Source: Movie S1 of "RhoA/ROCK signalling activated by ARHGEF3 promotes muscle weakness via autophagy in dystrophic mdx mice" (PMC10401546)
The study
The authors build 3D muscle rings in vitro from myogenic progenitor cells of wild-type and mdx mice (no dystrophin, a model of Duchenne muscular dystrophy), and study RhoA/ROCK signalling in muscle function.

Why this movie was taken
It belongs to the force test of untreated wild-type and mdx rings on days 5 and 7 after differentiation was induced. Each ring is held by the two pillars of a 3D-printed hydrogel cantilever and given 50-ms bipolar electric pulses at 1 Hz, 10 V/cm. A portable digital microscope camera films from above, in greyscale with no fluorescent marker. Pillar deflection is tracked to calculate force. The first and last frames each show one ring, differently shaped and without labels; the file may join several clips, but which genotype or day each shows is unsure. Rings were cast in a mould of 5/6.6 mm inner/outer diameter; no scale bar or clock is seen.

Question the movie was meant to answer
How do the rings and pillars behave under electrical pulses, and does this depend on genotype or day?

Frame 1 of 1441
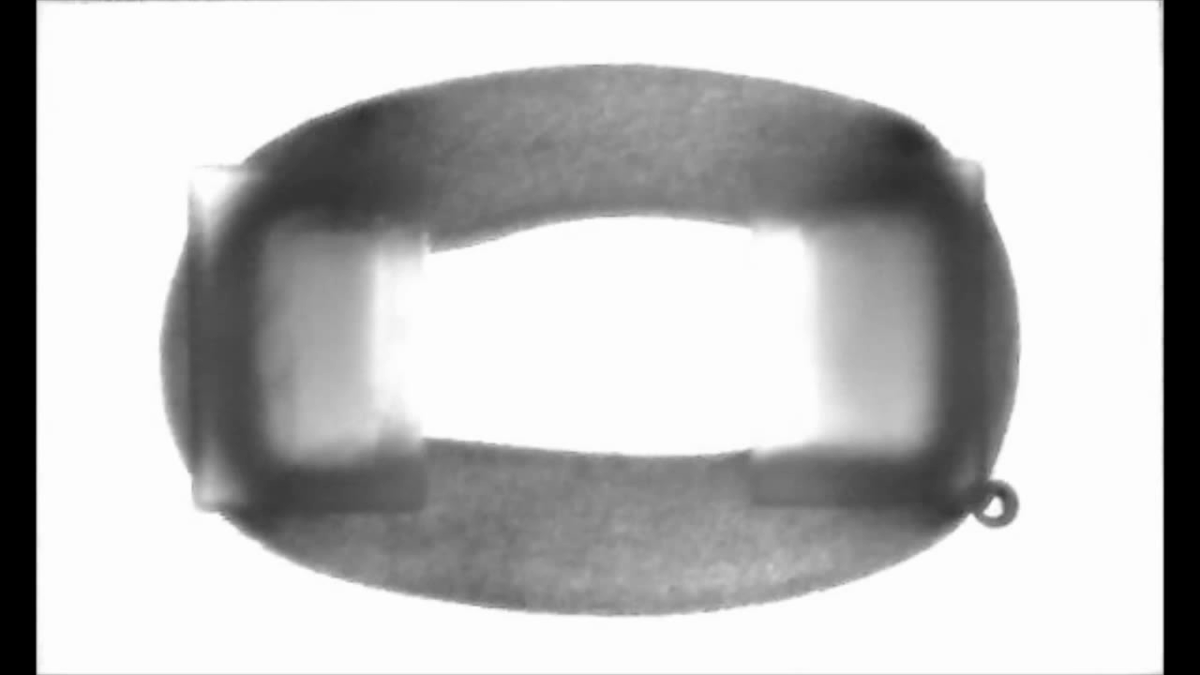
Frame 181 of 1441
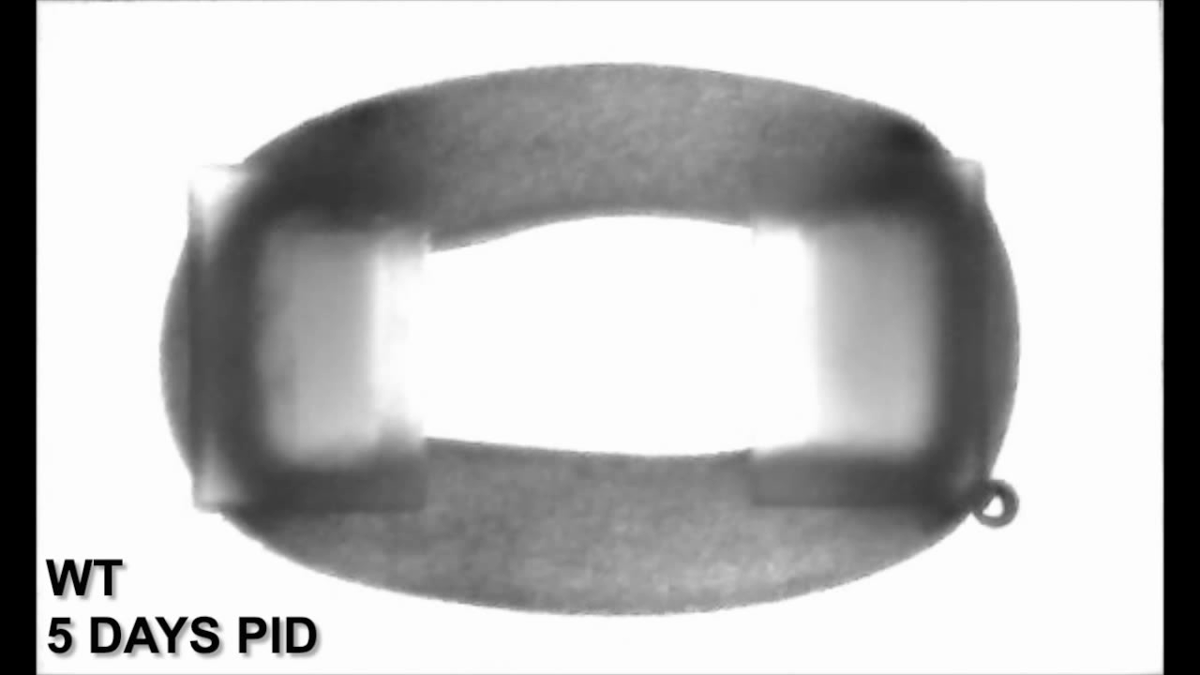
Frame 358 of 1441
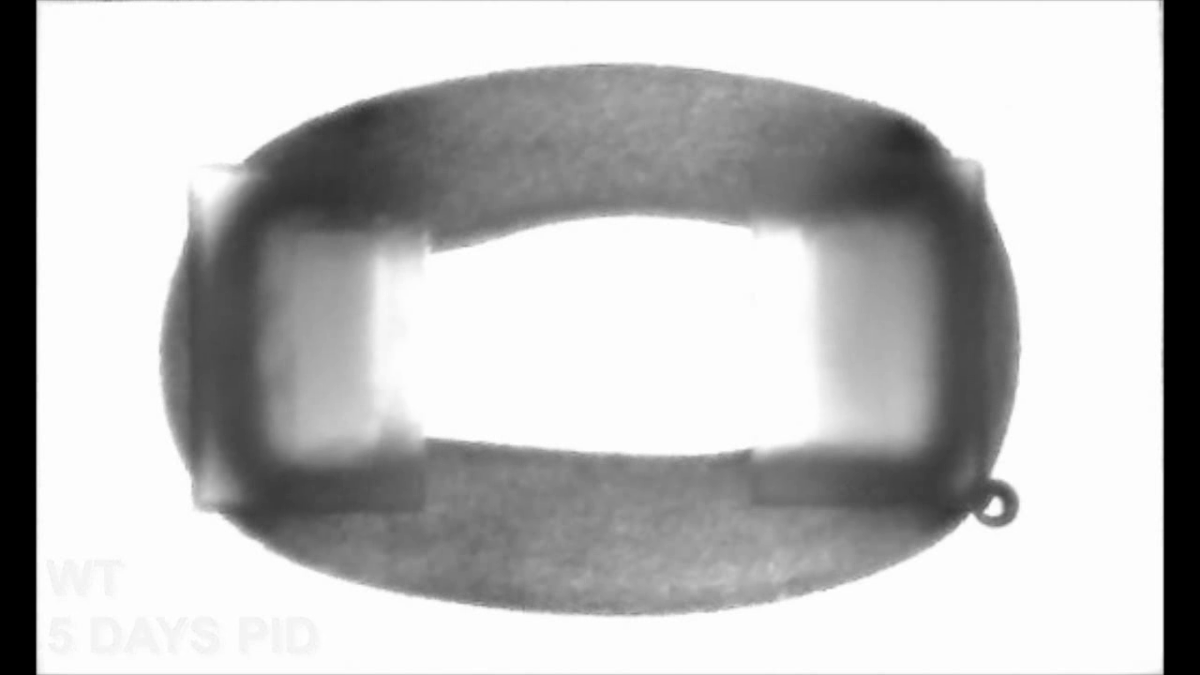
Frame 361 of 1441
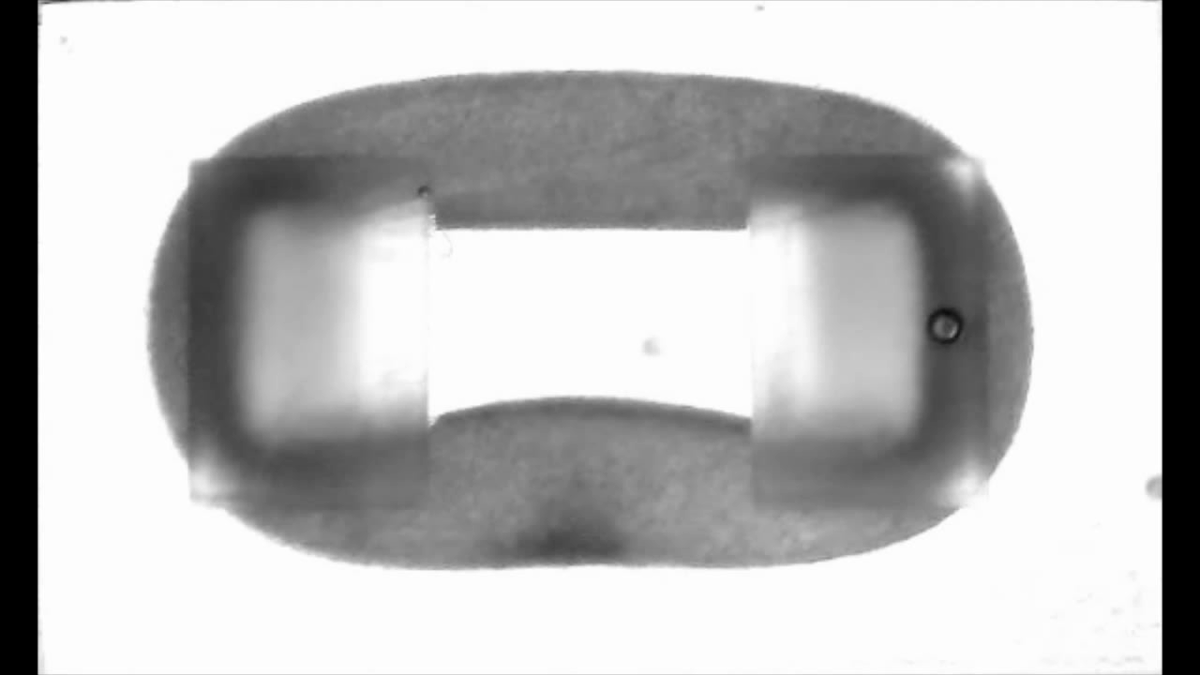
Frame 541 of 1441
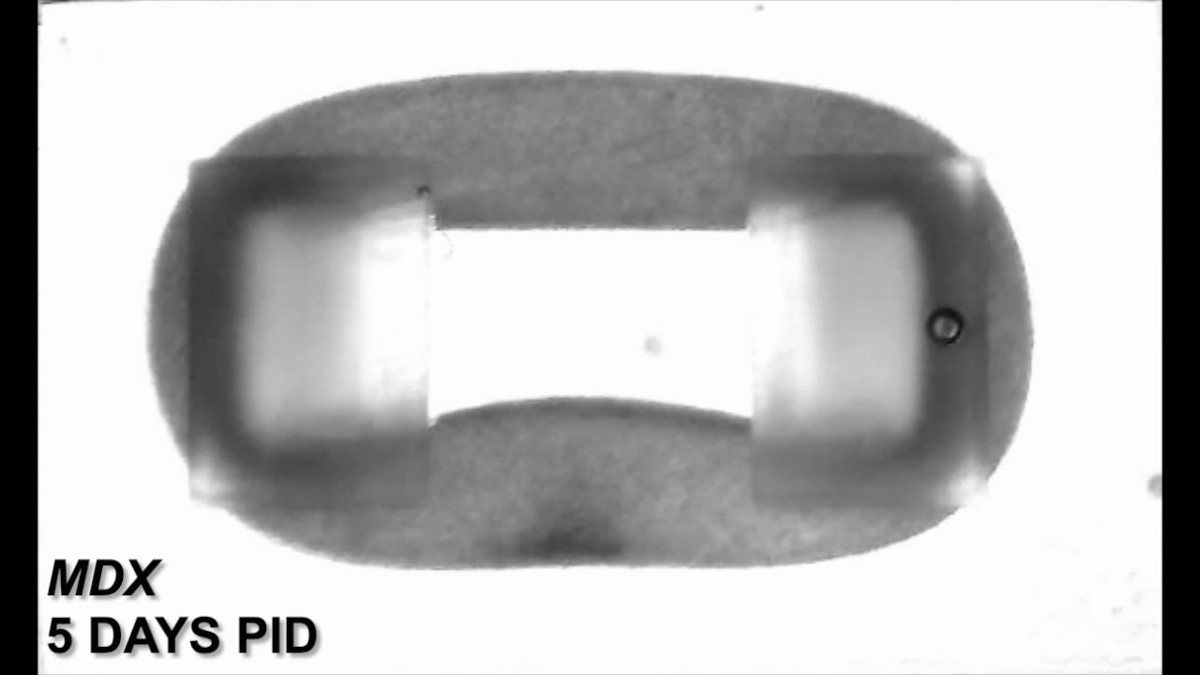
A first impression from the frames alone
Resting pillar spacing shifts in opposite directions: closer in wild-type, wider in mdx. By eye on the contact sheets, the resting inner gap narrows by roughly 5% from day 5 to day 7 in the wild-type clips and widens by roughly 5% in the mdx clips. The pillars have about the same apparent size in all four, so zoom alone is a poor explanation. The wild-type outline also becomes slightly slimmer, while the mdx outline becomes slightly longer and thicker. The shift is at least as large as the biggest twitch (about 3.4%) and is separate from twitching. If the rings were remounted on equivalent cantilevers, wild-type muscle would be gaining resting tension or compacting while mdx muscle yields. ROCK-driven actomyosin in myotubes and remaining mononucleated cells is a candidate, because it sets passive tension in many engineered tissues. The notes treated each gap singly and did not draw out this pattern. Pillar edges are blurred, and seating height, pillar tilt or printing differences could produce it, so it is a lead and not a result.

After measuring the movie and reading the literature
Opposite resting pillar shifts are not established
In one pair of clips per genotype the pillars look slightly closer on day 7 for the normal ring and slightly farther apart for the dystrophic ring, but the shifts are no larger than edge and magnification uncertainty plus the difference between two dystrophic rings that should be alike, so they say nothing reliable about resting muscle tension.

The deciding tests cannot be run: no unloaded cantilever, scale bar or repeat ring is shown. There is one WT pair and one mdx pair of clips, so nothing here can be said about genotypes.

A muscle ring bends its pillars inward at rest as well as during a twitch. The first reader saw the resting gap shrink from day 5 to day 7 in wild-type and grow in mdx, about 5% each. The method can see motion: twitches are recovered in all six clips of both movies, in the order the paper plots. Absolute spacing is harder. The pillar shafts are blurred and bright, and a white-gap width changes sign with brightness cut-off. From head edges, the raw gap changes by -3% in wild-type and by +2 to +4% in mdx. One ambiguous wild-type edge could reduce its change to about -1%. The signs are as reported; the sizes are smaller.

Magnification may explain part of the mdx widening. The straight sides of both mdx heads are 1.6% taller on day 7. But the re-check weakened this: the right head's corners show no enlargement, and the outline grew 3.8% across and 2.4% along, which uniform zoom cannot produce. Ring length grew only as much as the heads moved apart, so it is no independent scale. The corrected mdx change could be anything from almost zero to 4%. The outline fits best after a half-turn, suggesting one ring turned or remounted between days; heads sit elsewhere in the field and show different side faces.

The wild-type ring's arms are about 4% slimmer and its outline 2.4% narrower, with unchanged length. Some compaction is possible, and compaction is ordinary in engineered muscle rings. Its outer head distance fell by only 0.5%.

Two mdx rings, both day 5 by the figure design, differ by 5% in scaled gap. That equals or exceeds either shift, although different rings may vary more than one ring over time. The single Y-27632 clip has a 3% wider gap than vehicle, inside that spread; ROCK tone is untested.

The paper reports active tension, and I found no resting measurement in the text or figures read. The nearest paper opened measures resting tension in C2C12 tissue, rising by day 7 and then level, without mdx. I conclude that the opposite shift is not established and the tone interpretation not supported; a real failure of mdx rings to gain resting tension remains a weak possibility (7%).

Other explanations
1. Real inward bending or compaction in the WT ring, mdx essentially flat: about 13%. For: arms -4%, outline -2.4% across, gap -1 to -3% raw. Against: outer head distance only -0.5%; length unchanged (x 1.002); one ambiguous edge; one pair.
2. Real opposite shifts (WT in, mdx out), whatever the cause: about 9%. For: raw signs and the mdx measures against zoom listed above. Against: size within edge, scale and replicate spread; one pair each.
3. Rival 2 with ROCK-driven tone as its cause: about 3%, counted within rival 2; untested. The S2 Y-27632 ring has a 3% wider scaled gap than vehicle (0.985 versus 0.953), in the expected direction, but it is one blurred pair inside the 5% spread.
4. Different cantilevers, tilt or seating height: cannot be separated from the best explanation.
5. Drift during pacing: between-twitch gap rises above its pre-stimulus value by up to about 3 px (1%) in WT d7 and about 1 px in mdx d7, so choice of rest frame moves the answer by up to 1%.
Remaining 3%: anything not listed.

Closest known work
Nearest: PMC7906603 (opened at passages): C2C12 microtissues between posts; internal tension rises by day 7 of differentiation and stays level to day 14. Same: resting tension in engineered muscle. Differs: no mdx, bead sensors, many tissues, later days.
PMC12109395 (opened at passages): DMD versus healthy human 3D muscle on pillars, days 7-13; diameter and active force differ. No resting pillar gap in the passages read.
PMC10882755 (opened at passages): DMD knock-down 3D muscle with pillar displacement; no resting-tension passage found.
PMC6444989 (opened at passages): muscle rings compact over days in moulds before transfer to 3D-printed skeletons; no dystrophy.
I found no paper with opposite WT/mdx resting shifts (searches 14-17, 21-23, 28). Nothing is left that I claim as new.

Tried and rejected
White-gap threshold: sign depends on cut-off. Broad-window head edges: caught ring edges, replaced by narrow windows. Pure zoom as the whole mdx explanation: rejected on re-check, because corner edges and unequal x/y growth speak against it. Ring length as an independent scale check: rejected, because it follows the heads. Movie S2 as a ROCK test: one blurred pair of different rings. Micrometre calibration: not attempted, no scale bar in the movie.

